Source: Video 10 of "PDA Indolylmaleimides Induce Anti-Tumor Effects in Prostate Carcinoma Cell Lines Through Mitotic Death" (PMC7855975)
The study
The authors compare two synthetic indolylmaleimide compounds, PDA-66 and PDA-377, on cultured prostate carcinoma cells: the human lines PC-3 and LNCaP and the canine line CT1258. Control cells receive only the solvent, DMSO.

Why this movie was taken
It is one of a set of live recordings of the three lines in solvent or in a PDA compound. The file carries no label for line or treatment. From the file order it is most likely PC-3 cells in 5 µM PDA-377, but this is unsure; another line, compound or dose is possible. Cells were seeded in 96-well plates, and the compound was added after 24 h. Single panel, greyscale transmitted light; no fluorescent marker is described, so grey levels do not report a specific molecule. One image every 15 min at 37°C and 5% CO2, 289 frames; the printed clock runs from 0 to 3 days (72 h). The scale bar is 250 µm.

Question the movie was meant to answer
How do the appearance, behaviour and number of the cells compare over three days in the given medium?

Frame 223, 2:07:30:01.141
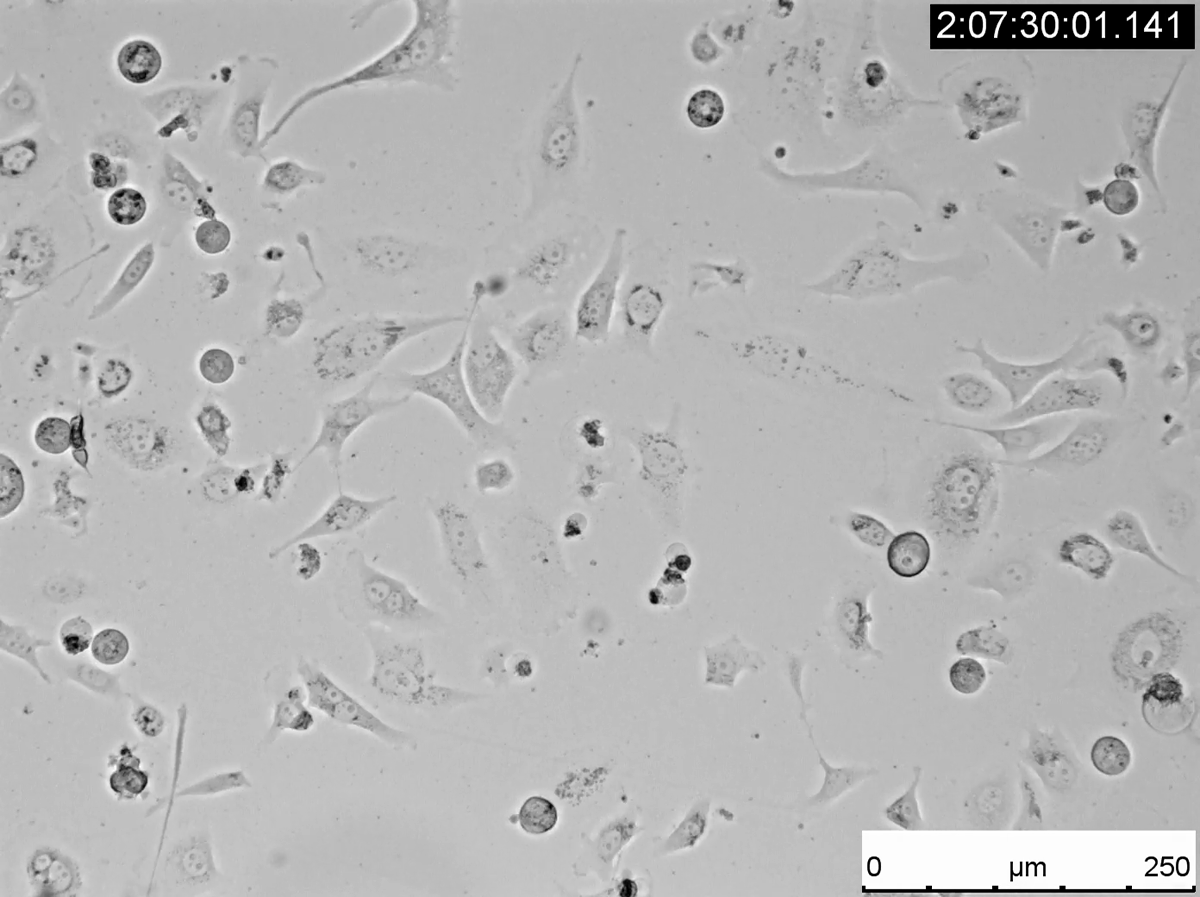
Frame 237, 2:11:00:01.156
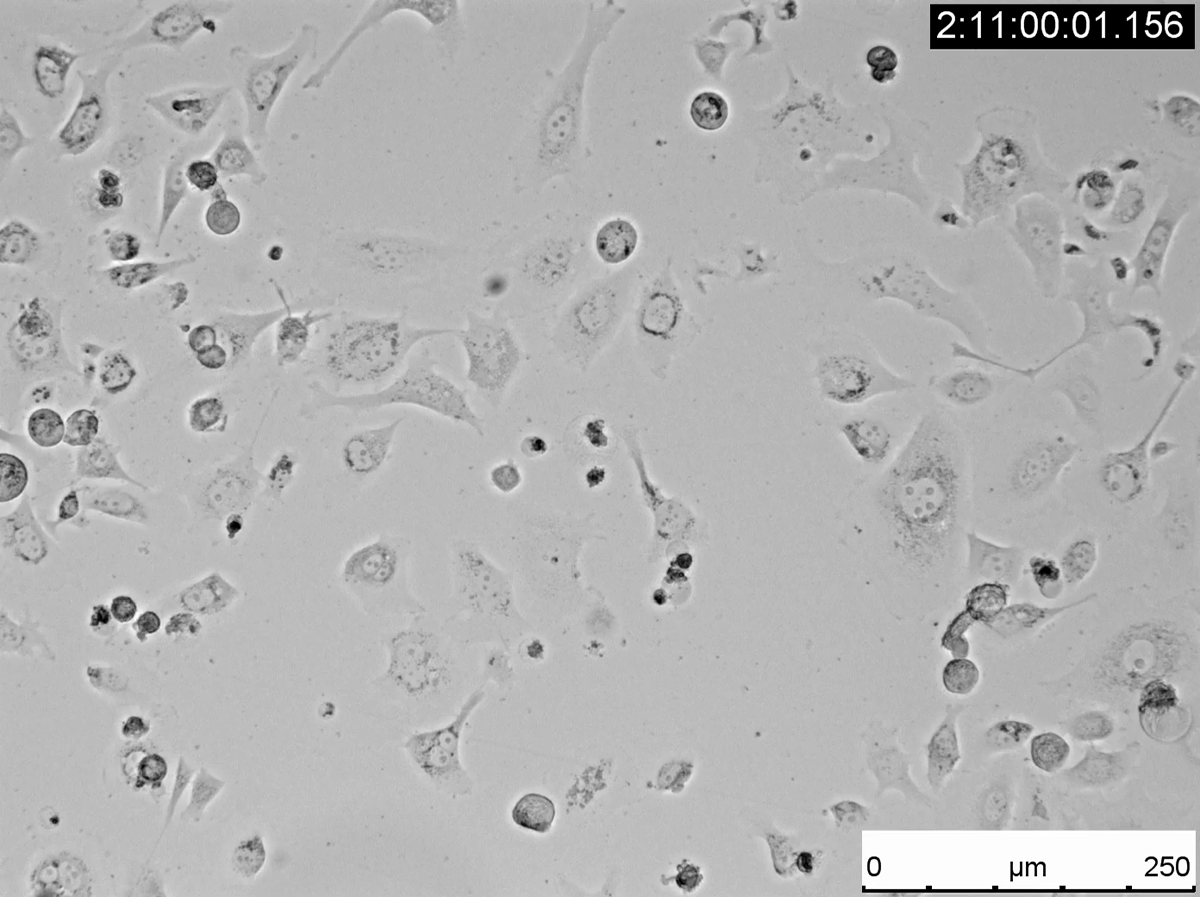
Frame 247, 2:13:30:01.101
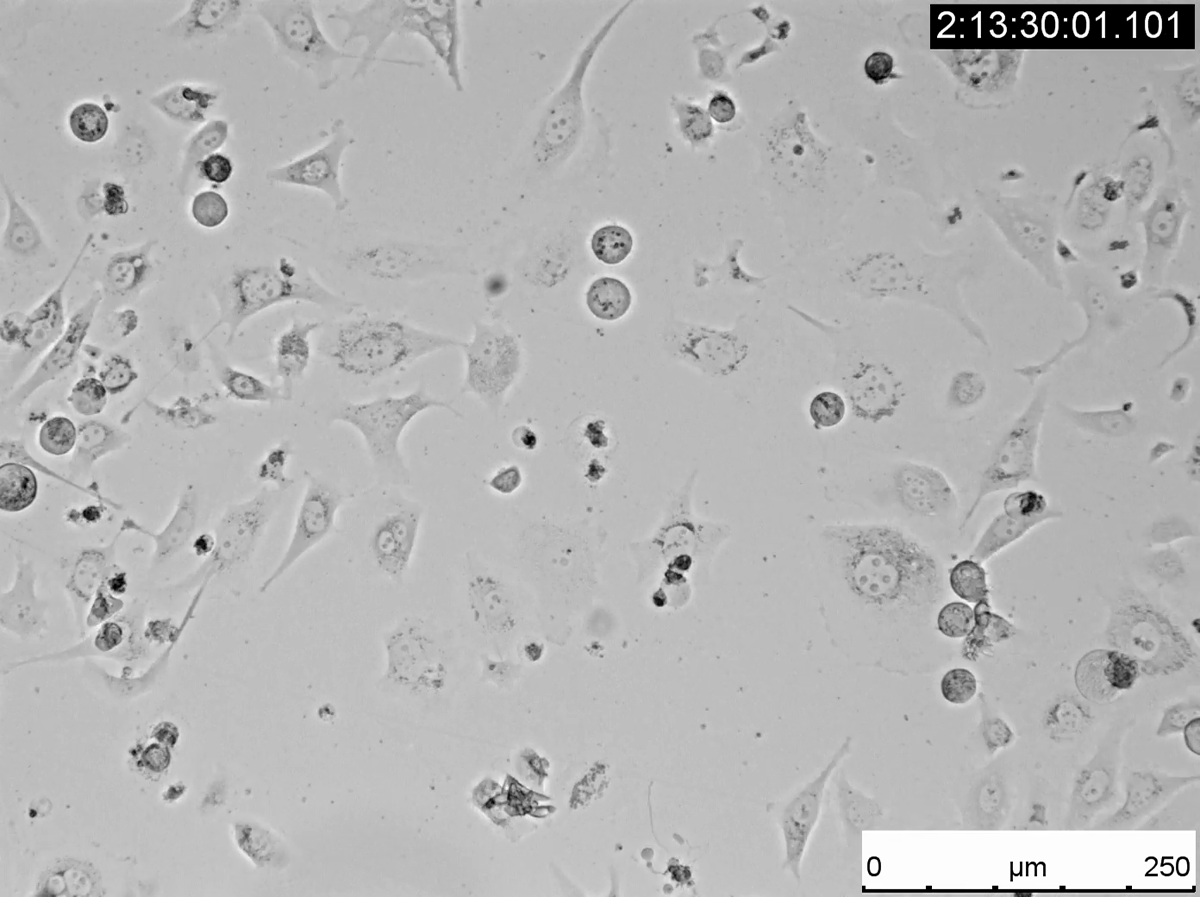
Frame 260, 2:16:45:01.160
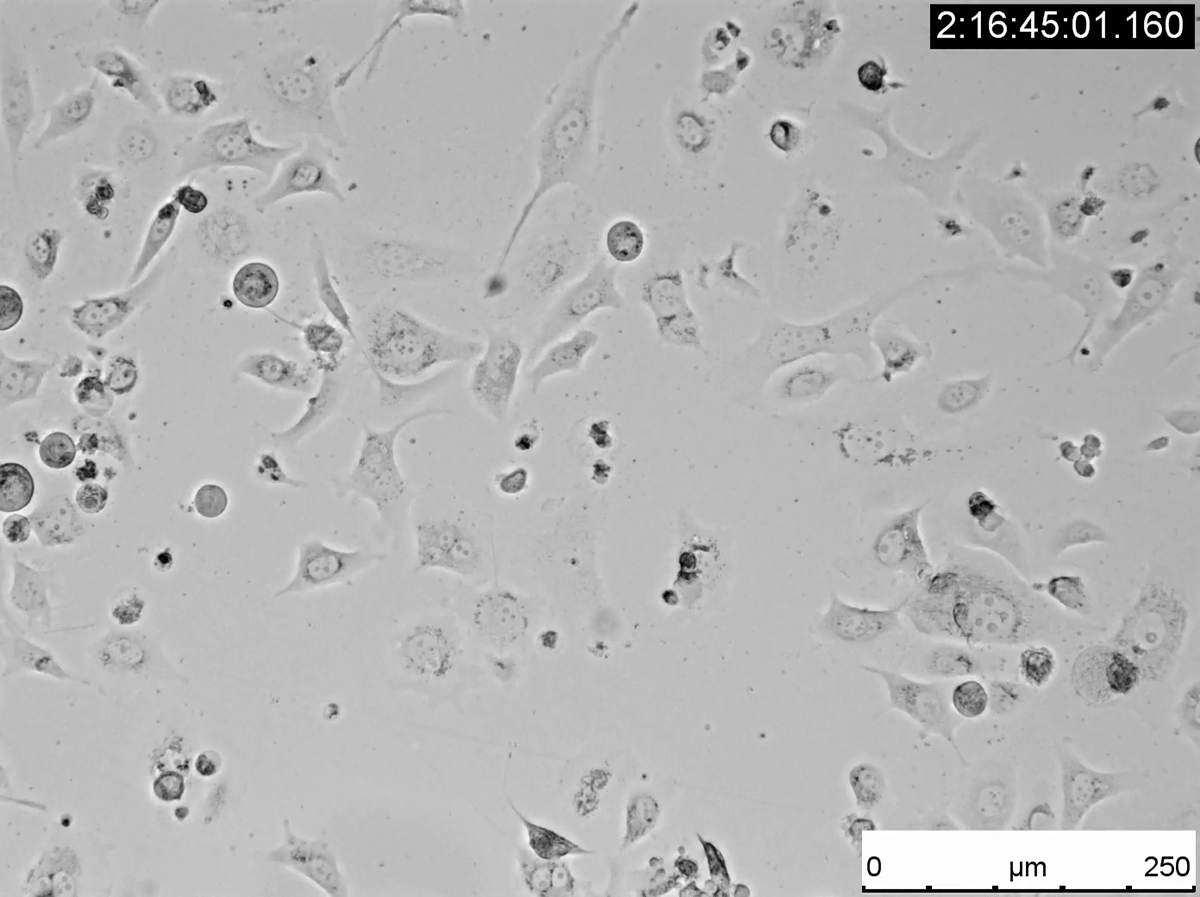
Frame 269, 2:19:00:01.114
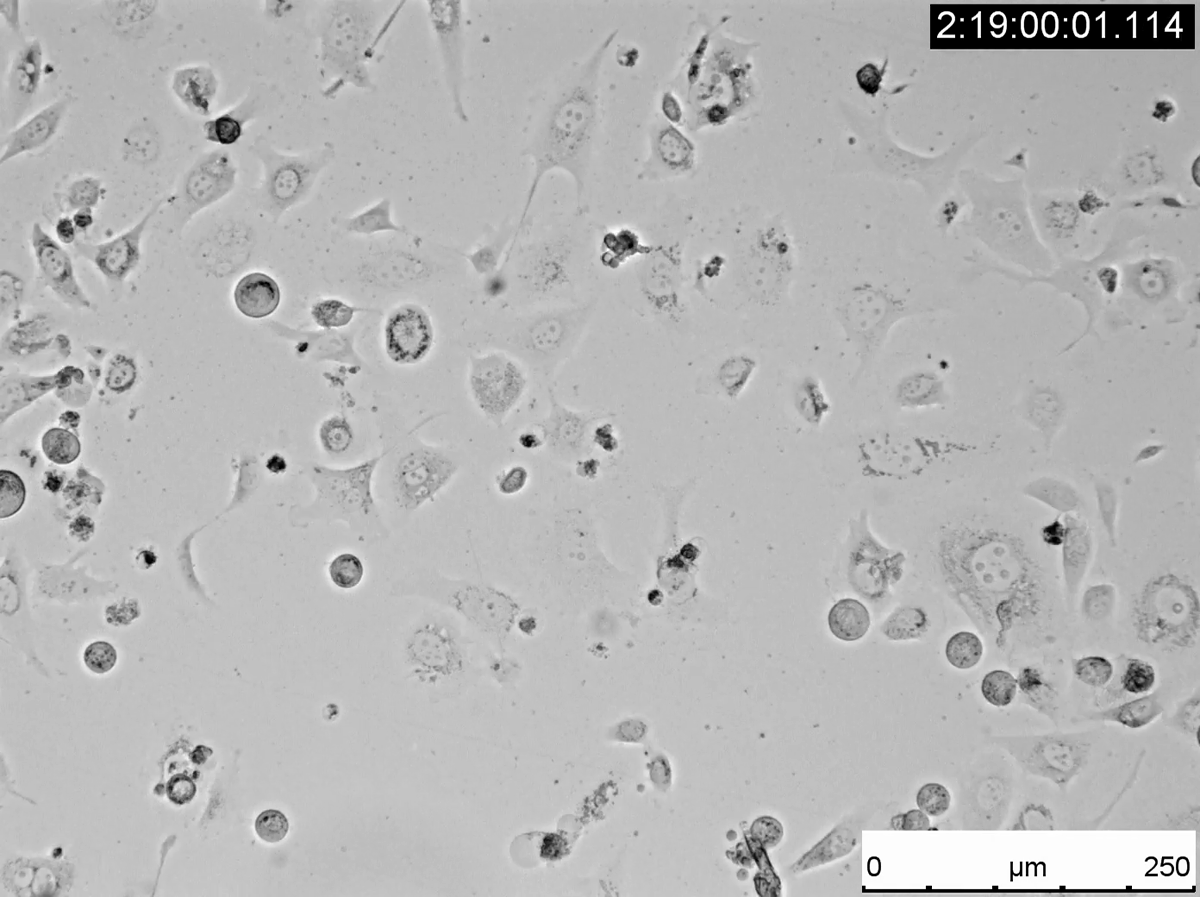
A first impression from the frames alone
Day-three arrests of about 14-16 h sit beside cells that cleave within a few hours. One left-hand sphere rounds by 2:05:00 and appears to hold the same place until it crumples at 2:21:15, about 16 h. The larger sphere at the border is present from 2:07:30 to 2:22:00, at least 14 h. Nearby spheres cleave meanwhile, for example at 2:10:45 after about 3.5 h, and another by 2:18:00. The summary noted that long rounding becomes rarer and suggested that the compound may wear off. These two cells suggest that a subset stays fully blocked, so cell-to-cell susceptibility (ploidy, checkpoint strength, drug efflux) may matter as much as loss of compound. The older sphere beside them was the one that crumpled at about 2:06:00; positions suggest the persistent sphere is its newly rounded neighbour.

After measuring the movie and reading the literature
Late long arrests also occur without drug
On day three two cells do stay rounded for about 15 and 17 hours while neighbours divide in about 3 hours, but a film that is probably the solvent-only control has similar long arrests in about 13 of 61 mitoses, so the two cells do not show that some cells stay more sensitive to the compound.

A cell that rounds for mitosis and cannot build a working spindle stays spherical until it dies, slips out undivided, or cleaves. The first reader saw two such spheres on day three beside quickly dividing cells and proposed that a subset stays fully blocked.

The tests that would settle this are missing: a day-three control count was not run, and re-dosing, washout, a DNA marker and a light-dose control cannot be run on these files.

The observation holds. The upper sphere forms between frames 210 and 211, persists through 277 and blebs at 278, about 16.75 h. The border sphere rounds at 222-223 and leaves the round state at 282, about 14.75 h; it does not die but respreads with a large pale nucleus, partly outside the field. The older neighbour crumpled by frame 217, and the quick divisions are real. Frames are not duplicated or drifting enough to matter.

They belong to a wider pattern. Of about 28 day-three mitoses read from strips, 21 were short and 7 lasted at least 6 h. On day one about 13 of 14 were long (p = 4e-5), though the day-one selection favoured long ones.

The control is telling. Video 1, solvent by file order and by growth to confluence, has about 13 long arrests among about 61 mitoses. Eight were re-read densely: flat cell, one persistent sphere, then death or flattening where the end is seen. This 21% is not distinguishable from 7 of 28 (p = 0.79), but the samples are small, cut-offs and size filters differ, and the control counts cover 0-38 h and probably overstate its long fraction. So long arrest alone is not evidence of special sensitivity; it does not prove that the two rates are equal.

Against a purely compound-free account, ordinary day-three mitoses take 2.75 h against 1.2 h in the control (p = 1e-7), so some compound effect probably remains. Sphere radius does not separate 6 long from 15 short cells (p = 0.75), a weak test that omits the large border cell. Cause is untested: light damage, spontaneous failure, residual compound and ploidy all remain possible.

The paper describes arrest, death and slippage (Fig. 2), not durations by entry time or control arrests in the text read; Figs 4-6 were not opened. Variable arrest lengths in one line are known (PMC5997697). The finding is real and mostly ordinary; its interpretation is unsupported.

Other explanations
(1) Residual compound plus cell-to-cell variation (the first reader's subset). For: 7 long and 21 short in one field at one time; short mitoses still slowed (p = 1e-7). Against: ~13 of 61 long in the probable control; efflux and checkpoint strength are unmeasured. About 0.3. (2) Long cells are large/polyploid survivors of day-one failure. For: B is very large; starts 198 and 221 look multinucleate. Against: sphere radius of 6 long vs 15 short cells has the same median (18.5 px, p = 0.75), B not included; large cells (starts 222, 263) also cleave within 4 h. Weak test (n=6, radius is only a proxy). About 0.15. (3) Replacement of spheres, dead spheres, tracking error. Against: continuous frames, flat nucleated cell before, granular contents, blebbing or respreading after. No DNA marker. Under 0.05.

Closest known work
Nearest opened: PMC5997697 (passages), RKO cells under several antimitotics, re-using Gascoigne and Taylor 2008: variable arrest durations and mixed fates (division, slippage, death) in one line and one drug. Same: spread of durations and fates. Differs: cell line, drugs; no comparison of late entries with solvent arrests in the passages read. PMC7855975 (opened): same experiment, same fates, no timing distribution. What is left as new: only the count of long arrests in these particular films, including the probable control. PMC9520339, PMC7893169 and PMC12832742 were seen as abstract openings only, not opened.

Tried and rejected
Duplicate-frame and drift tests: no artefact. A full-resolution circle detector was slow and noisy; a half-resolution one was used. Raw track durations were not trusted, as corpses, interphase nuclei and blebbing cells were tracked as spheres; scored events were read as image strips. Size proxy found nothing (p = 0.75), a weak test. Against my reading: short day-three mitoses remain slower than control (p = 1e-7); long control cells and main cells were not counted with one cut-off; size filters differed (control short >=15 px radius, control long >=13.5, main >=13.5) which, with missed control mitoses under 0.8 h, tends to overstate the control's long fraction. Late control entries were not scored, and Videos 2 and 11 give no fraction.

